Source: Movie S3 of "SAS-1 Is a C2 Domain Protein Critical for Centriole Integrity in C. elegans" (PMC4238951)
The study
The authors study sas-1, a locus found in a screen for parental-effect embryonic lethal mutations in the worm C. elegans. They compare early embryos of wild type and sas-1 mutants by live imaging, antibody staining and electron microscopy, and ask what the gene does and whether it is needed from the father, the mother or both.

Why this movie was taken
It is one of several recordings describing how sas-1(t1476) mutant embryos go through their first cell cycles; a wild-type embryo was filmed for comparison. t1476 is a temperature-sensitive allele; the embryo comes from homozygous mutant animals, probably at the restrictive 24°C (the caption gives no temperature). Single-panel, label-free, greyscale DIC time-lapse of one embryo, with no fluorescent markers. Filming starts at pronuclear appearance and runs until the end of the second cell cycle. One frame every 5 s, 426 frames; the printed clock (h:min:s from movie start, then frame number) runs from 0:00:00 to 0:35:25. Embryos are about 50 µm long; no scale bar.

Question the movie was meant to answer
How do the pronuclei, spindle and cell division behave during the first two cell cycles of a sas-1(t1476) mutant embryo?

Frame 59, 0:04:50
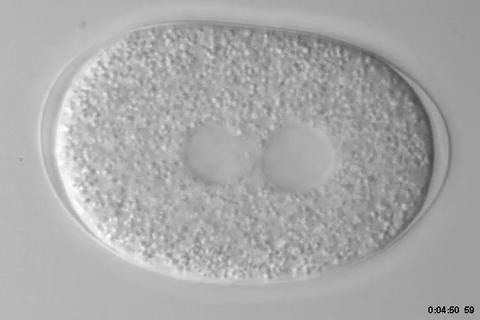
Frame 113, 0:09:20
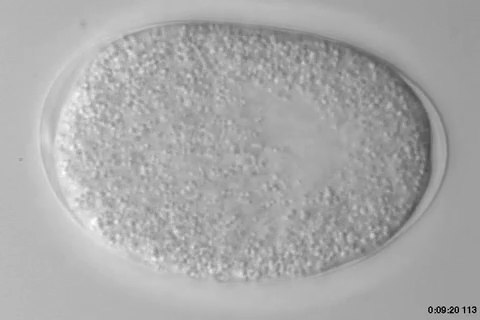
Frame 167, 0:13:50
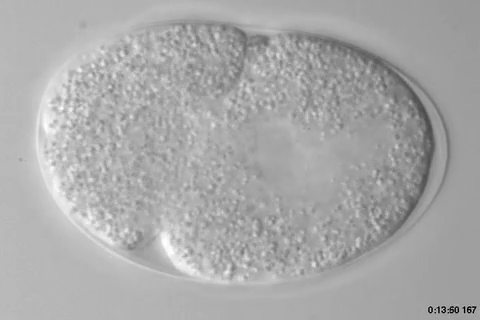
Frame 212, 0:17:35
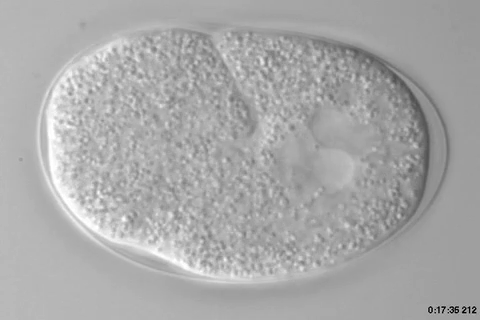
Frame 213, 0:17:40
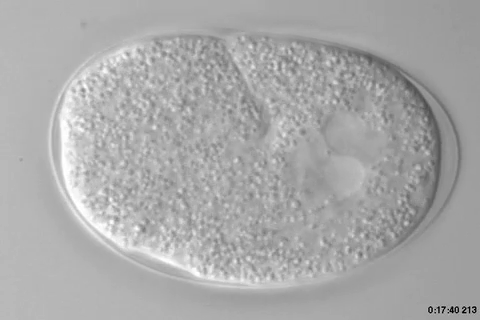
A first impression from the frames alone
Bipolarity fails in the very first mitosis, although the sperm side still supports pronuclear meeting and centering. Seen: the pronuclei meet (frames 59-73) and move to mid-embryo, but the pair stays lengthwise, never rotates (frame 86), and is followed by one irregular clear zone with no anterior counterpart (frames 98-171). Known: sperm centrioles seed both poles of the first spindle, and a pure duplication defect in the embryo normally spares that spindle. Inference: a microtubule array good enough to migrate and center but not to rotate or split would fit a single working centrosome, or two that weaken between pronuclear meeting and mitosis. That points to a problem in, or soon after arrival of, the sperm centrioles.

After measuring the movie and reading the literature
First spindle of sas-1 mutant has one pole
In this mutant worm embryo the egg and sperm nuclei meet and move to the middle, but they do not turn and the first division forms one clear mass instead of a two-ended spindle, which the source paper already reports and traces to unstable sperm-derived centrioles.

What cannot be tested comes first: this is one embryo, in one focal plane, without markers, so the number of asters is inferred.

In a normal worm zygote the sperm brings two centrioles. They form two asters, which center the joined egg and sperm nuclei, turn them, and become the two ends of the first spindle. The finding says that here meeting and centering work while rotation and bipolarity fail, and it places the fault in the sperm centrioles.

The observation holds in this embryo. The joined pronuclei move from about 0.59 to 0.51-0.53 of egg length, while their long axis stays within 3 degrees of the egg axis in 9 of 9 sampled frames over 160 s. The wild-type pair tilts from 22 to 61 degrees in 60 s and then completes the turn. One broad zone follows, at most 184 pixels long with no second lobe, whereas the wild-type spindle stretches to about 300 pixels with two separating ends. Furrows regress and nuclei re-form in one cluster.

Across films, one zone is seen in 3 of 4 mutant embryos (main, S2, S5). S4 counts against a clean rule: its zone is narrow and lies along the axis, with a separate clear spot that becomes an outlying nucleus. Both embryos with normal sperm are bipolar. The pair does not turn in the main movie, S4 and S5, but turns part way in S2, from 13 to 32 degrees.

The best explanation is one working microtubule-organizing centre left after sperm centrioles fall apart. The paper supplies the evidence: first-cycle monopolar spindles in 41 of 46 mutants, 14 of 18 embryos with only a mutant father and 0 of 6 with only a mutant mother, and one centre in 35 of 40 embryos at pronuclear migration or meeting. Mutant sperm has two normal-looking centrioles, yet paternal SAS-6 is usually lost soon after fertilization. Fig. S2 follows one live embryo that has two centres during migration and loses one around pronuclear meeting. So both timings that the reader offered, one centre from early on or loss around meeting, occur, and this film cannot choose between them. The step from one aster to failed rotation is my inference.

The finding is correct, but it is the paper's own headline. The text cites this movie for it, Fig. 1 draws it and Fig. S7 models it. The rotation measurement was not found in the text, but it is expected and rests on four embryos, one of which turns partly. It is a sound blind rediscovery with little new interest.

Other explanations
1. Compact or tilted bipolar spindle out of focus: about 5%. For: one focal plane, oblique elongated zone (frames 114-146). Against: no two separating lobes, nuclei re-form in one cluster, and the paper's staining shows one MTOC in most embryos.
2. Two centrosomes present at meeting, with loss later. The reader's version, that both weaken, about 5%: some embryos in Table S2 have MTOCs without centriolar markers, but one strong aster remains in most. The version where one of two is lost around pronuclear meeting is shown live in Fig. S2, is part of the best explanation, and cannot be told from earlier loss in this film.
3. Sperm brings one centriole, as in zyg-1 or sas-5 males: under 2%. The paper finds two by EM, and two GFP-SAS-4 foci in about 30% of embryos as in controls.
4. Non-centriolar cause: under 2%. Normal sperm gives a bipolar first spindle (S6; 6/6 in Table S1).

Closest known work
PMC4238951 (source, opened): same strain, same movie, same phenotype and explanation; its marker and reciprocal-cross experiments are largely the tests the first reader proposed. Left over: only the measured lack of pair rotation.
PMC12141670 (opened, passages; nearest other paper): SSNA-1 keeps C. elegans centrioles intact and interacts with SAS-1, whose role in embryonic centriole stability it cites. Differs: extra poles dominate, and monopolar spindles arise at the second cycle in zyg-1 mutants.
PMC10158834 (abstract opening only): sperm supplies both zygotic centrioles; follows normal ones.
The source cites zyg-1 and sas-5 mutant males for sperm with one centriole; those papers were not opened.

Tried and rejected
Views at gain 1.5 saturated; contrast redone in a check. The a check table was cut off in S2, so S2, S4, S5 and S6 were measured again in a check. My first statement that S4 simply repeats the defect was narrowed to equivocal after a check. My first S2 range reached 44 degrees, but frames 128-140 are after the pronuclei collapse, so the reliable value is 13 to 32. Angles of round zones were not used (S1 frames 66-74, main 90-98). The S4 position-time plot was too noisy from focus changes.

